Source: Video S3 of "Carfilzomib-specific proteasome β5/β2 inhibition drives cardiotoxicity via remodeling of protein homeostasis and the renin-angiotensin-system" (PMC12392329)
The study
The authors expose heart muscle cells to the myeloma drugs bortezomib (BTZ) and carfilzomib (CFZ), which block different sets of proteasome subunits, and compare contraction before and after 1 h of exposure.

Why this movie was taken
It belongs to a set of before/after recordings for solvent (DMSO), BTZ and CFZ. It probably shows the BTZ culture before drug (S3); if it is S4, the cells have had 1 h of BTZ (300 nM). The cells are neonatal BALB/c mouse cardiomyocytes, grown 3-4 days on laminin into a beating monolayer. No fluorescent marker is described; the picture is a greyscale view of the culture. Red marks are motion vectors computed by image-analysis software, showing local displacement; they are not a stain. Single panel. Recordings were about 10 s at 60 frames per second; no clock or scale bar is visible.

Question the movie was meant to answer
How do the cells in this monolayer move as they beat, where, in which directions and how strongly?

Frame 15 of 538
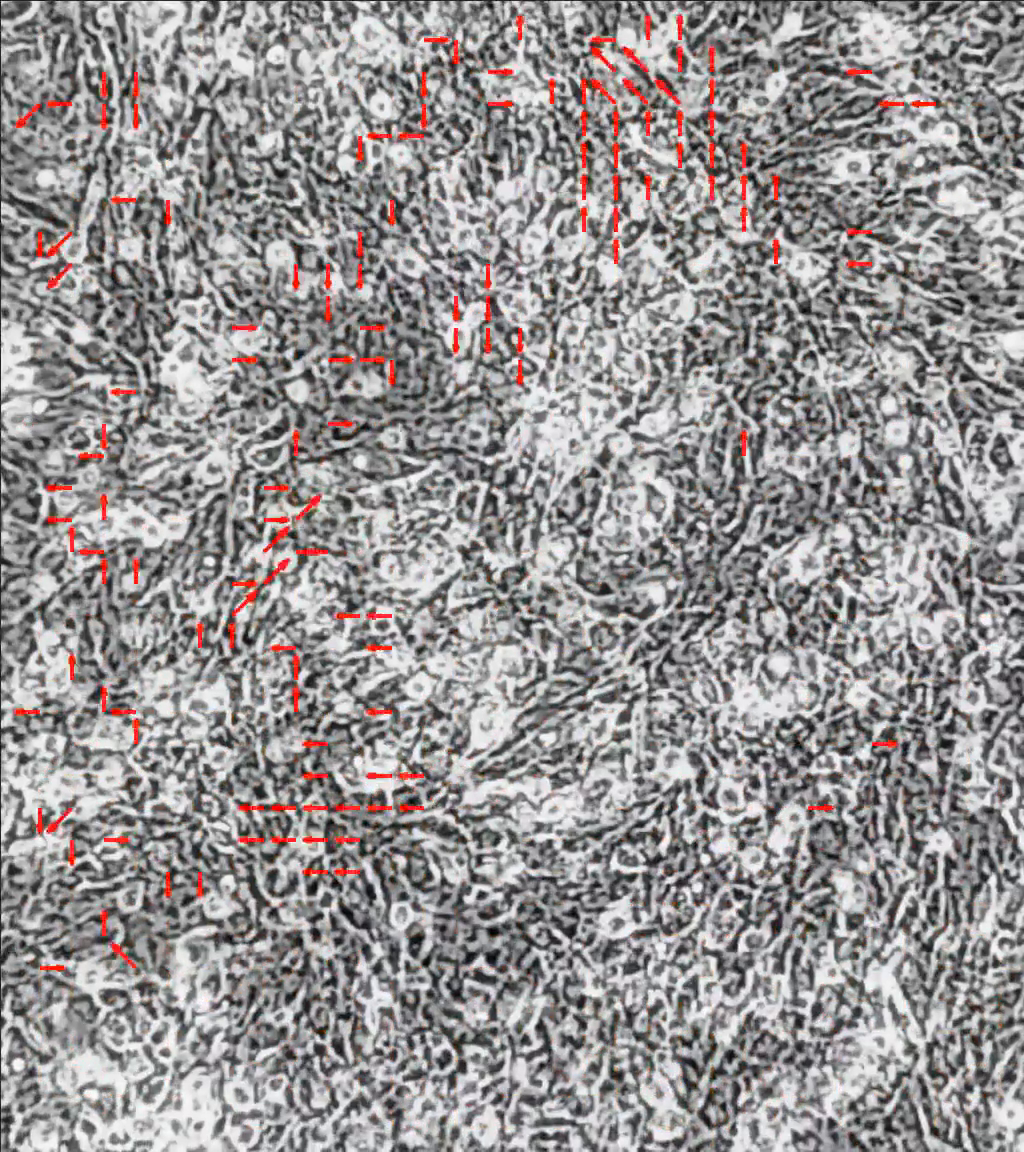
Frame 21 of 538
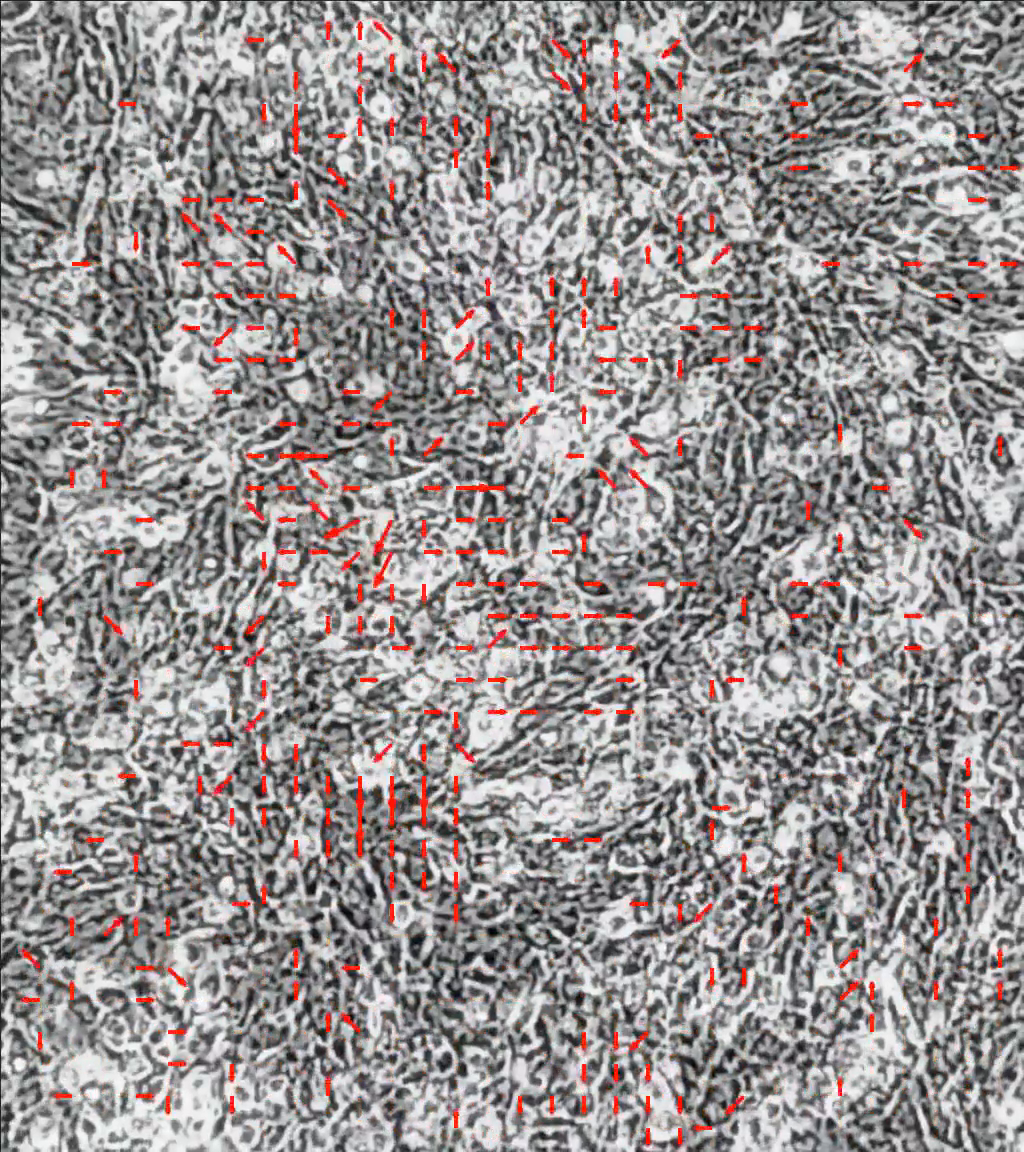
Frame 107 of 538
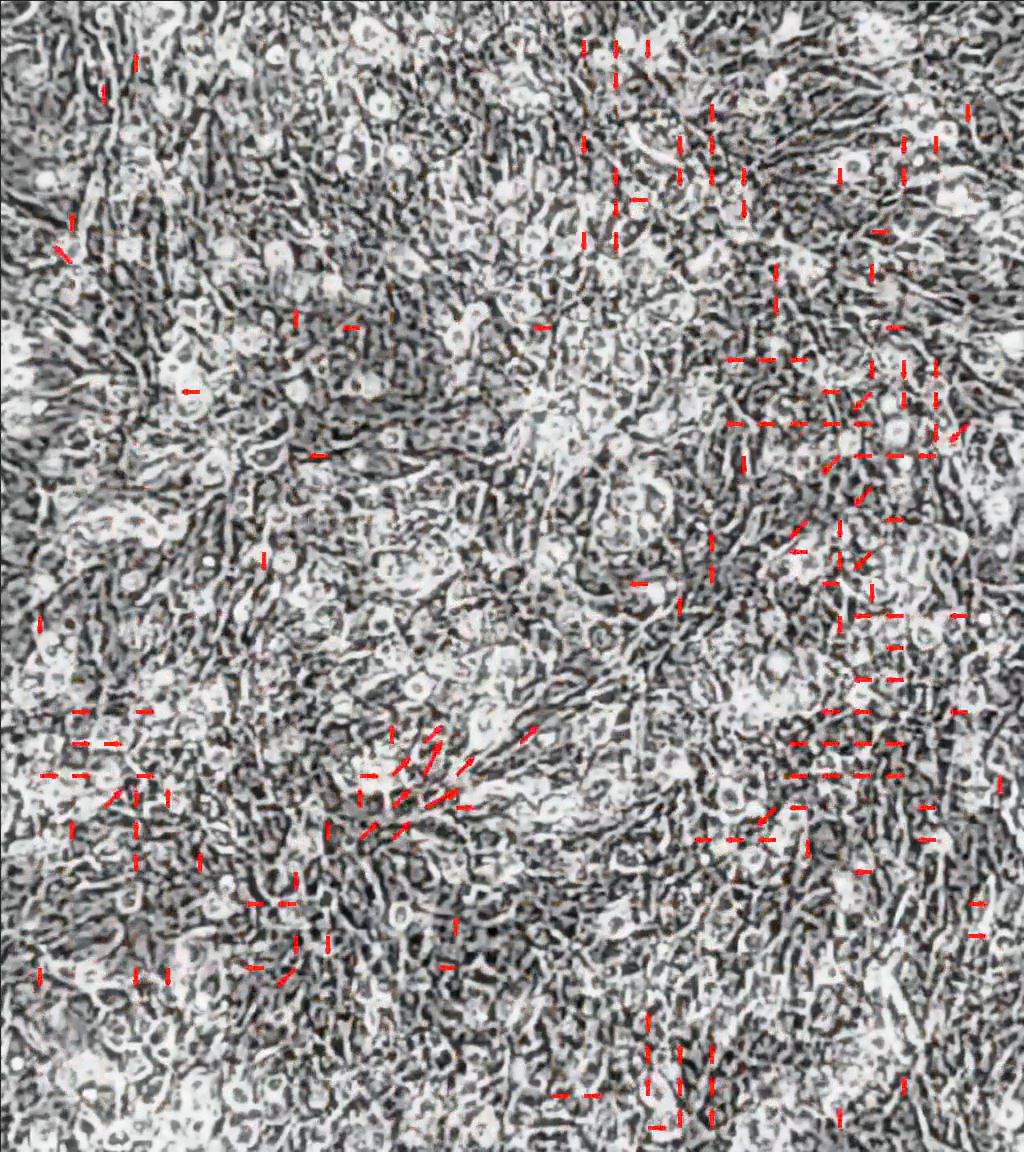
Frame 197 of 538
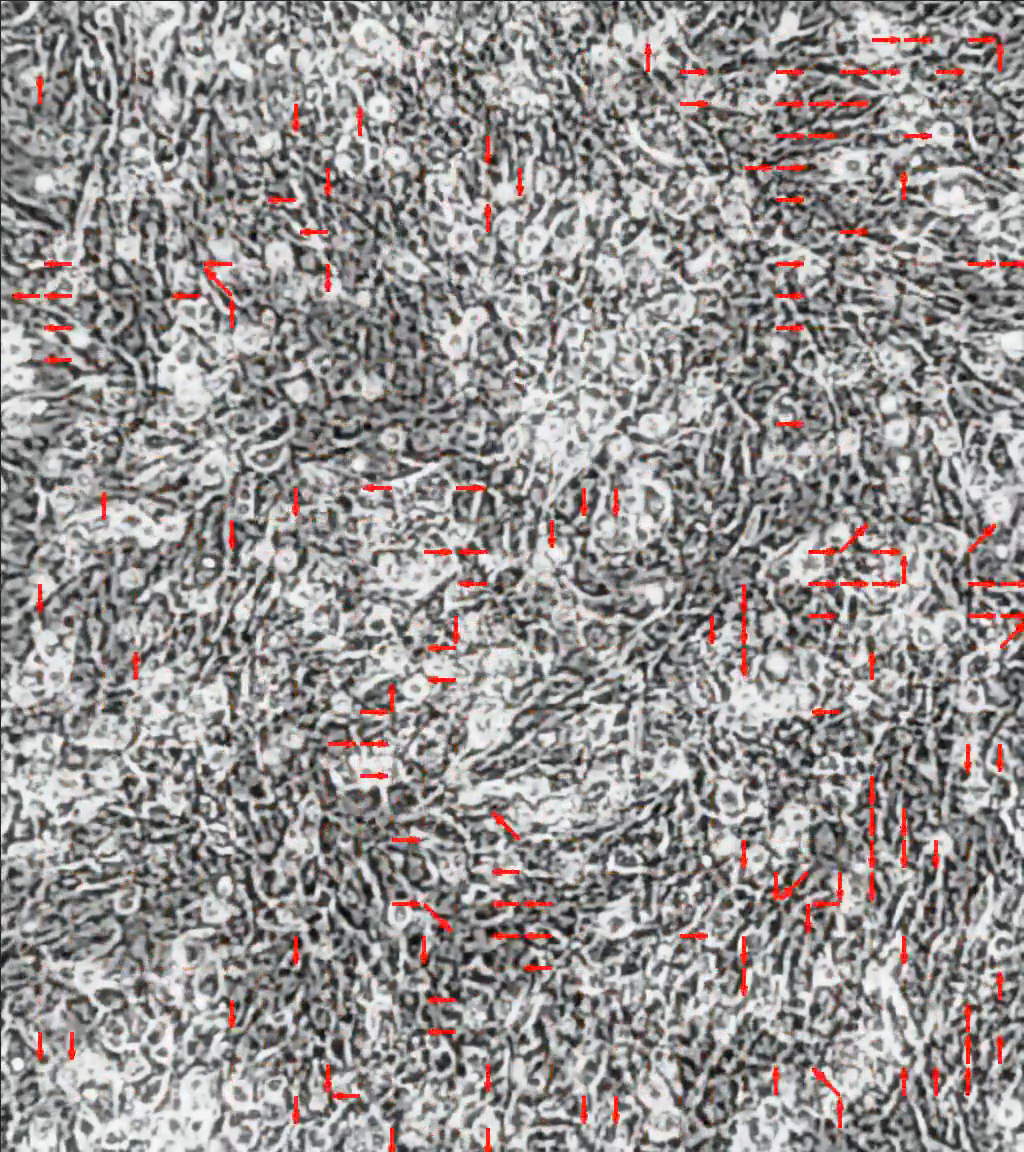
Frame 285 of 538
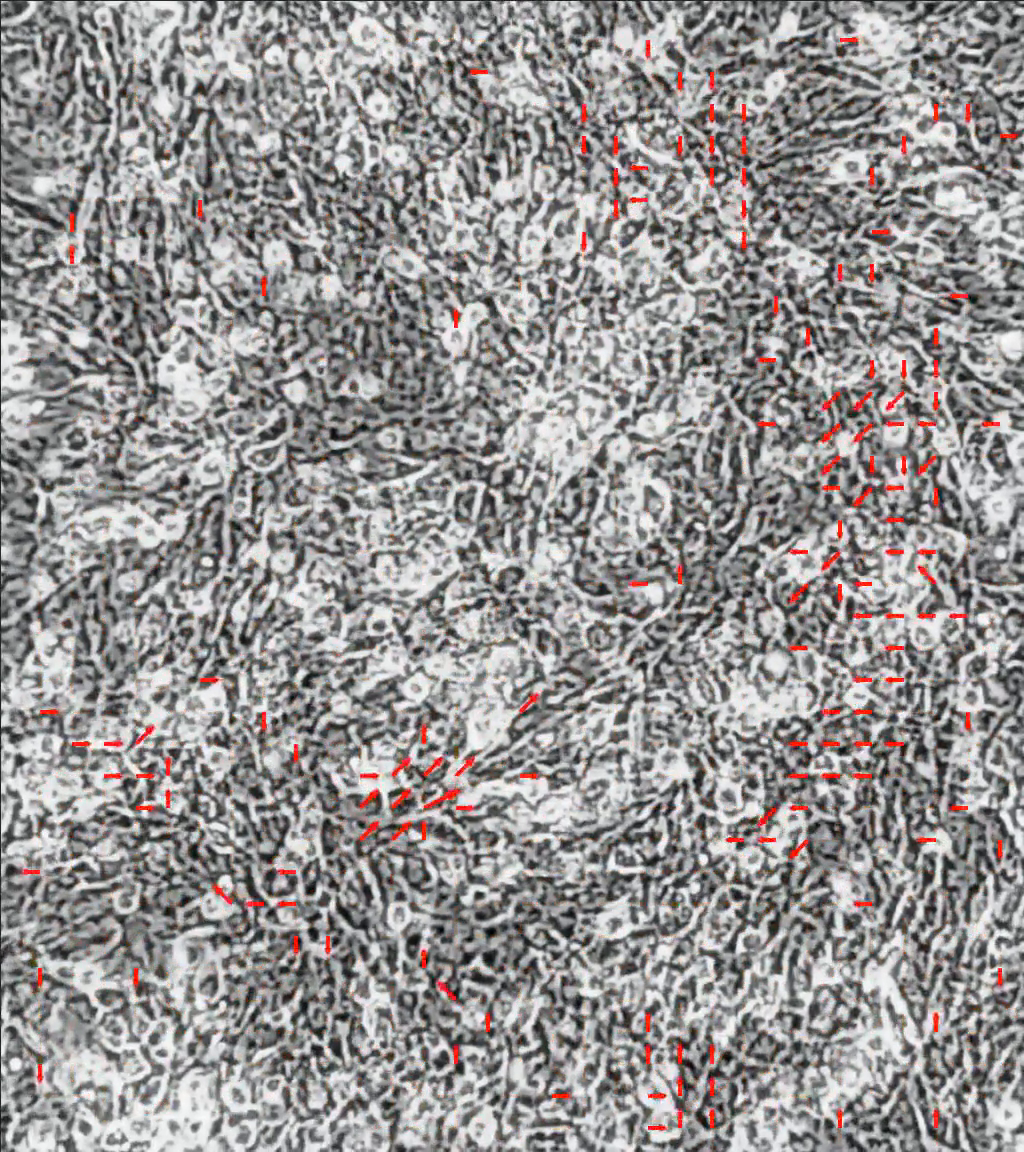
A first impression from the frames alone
A bundle runs a wide, repeated clockwise loop in every beat instead of retracing its shortening path. Seen in frames: the bundle slides left at onset (15, 16, 154, 391), rises (77, 414), turns right near peak (197, 276, 475), drops (200, 399, 537), then drifts up and right along its axis (46, 107, 285, 445). The order recurs across the movie, so it is not random jitter. Established: a single contractile element against a linear spring should go out and back along one line. Inference: a loop needs at least two pulls with different time courses, such as neighbours in different orientations releasing at different times, or viscoelastic lag. Whether other neighbourhoods loop with the same handedness is unreported, and it would separate a local tug-of-war from a sheet-wide rule.

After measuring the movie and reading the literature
Beating heart-cell patch moves in a repeating loop
In all 26 beats measured, one patch of a heart-cell sheet traces an open, mostly anticlockwise loop: it is pulled up-left, falls past its resting place and slides home, while the tissue above it shortens first and the tissue below it shortens later.

A small patch beside a clump of rounded cells in a beating mouse heart-cell sheet does not go out and back along one line. Tracking the cell texture with the red arrows masked shows it moving left and up by about 4.5 pixels, dropping to about 1.8 pixels below its resting height, then sliding up-right home. This repeats in all 26 usable beats. It is not made by the arrows: pasted on a still image they give no loop, on straight-line motion almost none, and a synthetic loop is recovered. The field as a whole moves by less than a quarter of a pixel.

The first reader's handedness is wrong. The arrows appear in the order given, but the path runs anticlockwise, with a very small clockwise lobe on top, in 26 of 26 beats. The reader's open question is answered: loops of both senses occur in this field, 90 anticlockwise and 67 clockwise, mostly narrow, and in four other movies. There is no sheet-wide sense of rotation.

Why the loop? Around this patch, the tissue above shortens by about 4% while that below is stretched; about six frames later the tissue below shortens by about 2% while that above is stretched. The later minimum lies below in 26 of 26 beats. The complete swap is confined to the patch's core: 18 to 26 of 26 beats in four columns, almost none beside them. That is seen. That cells with a later or longer twitch actively pull is inferred; passive recoil would look similar, and no calcium or force was recorded.

The idea does not generalise on these data. On a coarser grid the swap is found in 1 of 13 wide-loop windows here and 0 of 19 in the other movies. Unequal shortening times of neighbours go with open loops in this movie, but not significantly in any other. Rocking out of focus is less likely than it first seemed, since the arrow mask explains most of the brightness and contrast change, but it is not excluded.

The source paper keeps only speeds and amplitudes. Phased, uneven contraction of monolayers on rigid supports is known (PMC9299844), as is a conserved loop-like path on the beating heart (PMC5387404). What is left as new is one patch with its loop and its local strain measured together: real, modest, and a new case of a known behaviour.

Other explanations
1. Arrow, look-ahead or tracker artefact: <0.03. Against: a check controls.
2. Camera or stage drift: <0.02. Against: field median <=0.23 px, both senses of loop in one field.
3. Out-of-plane rocking or shading as main cause: 0.10. For: larger brightness/contrast change here; across the field |area| and displacement correlate weakly with contrast change (Spearman 0.21 and 0.22). Against: axis ratio does not (0.11, p=0.15); brightness does not (0.08 to 0.10, p>=0.17); the arrow mask explains most of the patch's change. The picture shows height only indirectly, so not excluded.
4. Passive mechanics (anisotropic viscoelastic recoil, uneven adhesion) without a second active pull: 0.20. Simple lag on one linear, isotropic axis keeps a straight path (inference), but anisotropic recoil could open it, and the failed field-wide swap test leaves room for this.
5. Conduction delay alone: about 0.05 (counted within timing differences). The patch starts at one shared frame, about +2, while the second pull comes about 6-7 frames later (roughly 0.1 s if 60 fps).

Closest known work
NEAREST, PMC9299844 (opened, passages): hiPSC-cardiomyocyte monolayers on rigid glass/plastic contract in several phases that vary across the sheet; absent in detached sheets, soft gels or single cells; a cluster model attributes it to cell heterogeneity and adhesion on stiff supports. Same: phased local motion in a stiffly attached monolayer. Differs: human cells, scalar motion signal; no two-dimensional loop in the passages read.
PMC5387404 (opened, passages): a marker on the beating heart follows a well-conserved contraction-relaxation trajectory, 'a kind of hysteresis loop', attributed to viscoelasticity. Same: repeatable loop per beat. Differs: in situ heart.
PMC7511828 (opened, passages): in hiPSC sheets relaxation spreads from the centre, and the centre may be passively stretched; no loop in the passages read.
PMC6895104 (opened, passages): strain and synchronicity maps of beating tissue; no loop path in the passages read.
PMC5591919 (opened, passages): x,y markers on mouse syncytia reduced to scalars. PMC10799933 (opened, passages): trajectories only as software input.
LEFT AS NEW: one patch in a neonatal mouse sheet whose two-dimensional loop is measured together with an opposed, swapping strain on its two sides.

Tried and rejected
Arrow contamination and tracker bias; whole-field drift; a sheet-wide rotation sense; the clockwise label (26/26 beats against); openness as a by-product of shading (no link of axis ratio with brightness or contrast; a weak link of |area| with contrast). A general link between wide loops and swapped strain: not supported; the looser timing link holds in this movie only. Small-window re-tracking was largely unscorable. A check used a late onset rule and the main-grid times in checks are one frame off; times quoted here for that grid are the corrected ones of a check. Drug effect on loops: not tested, one movie per condition and unlike fields. Three searches for looped paths in cultured heart cells gave no exact match in titles or abstracts.

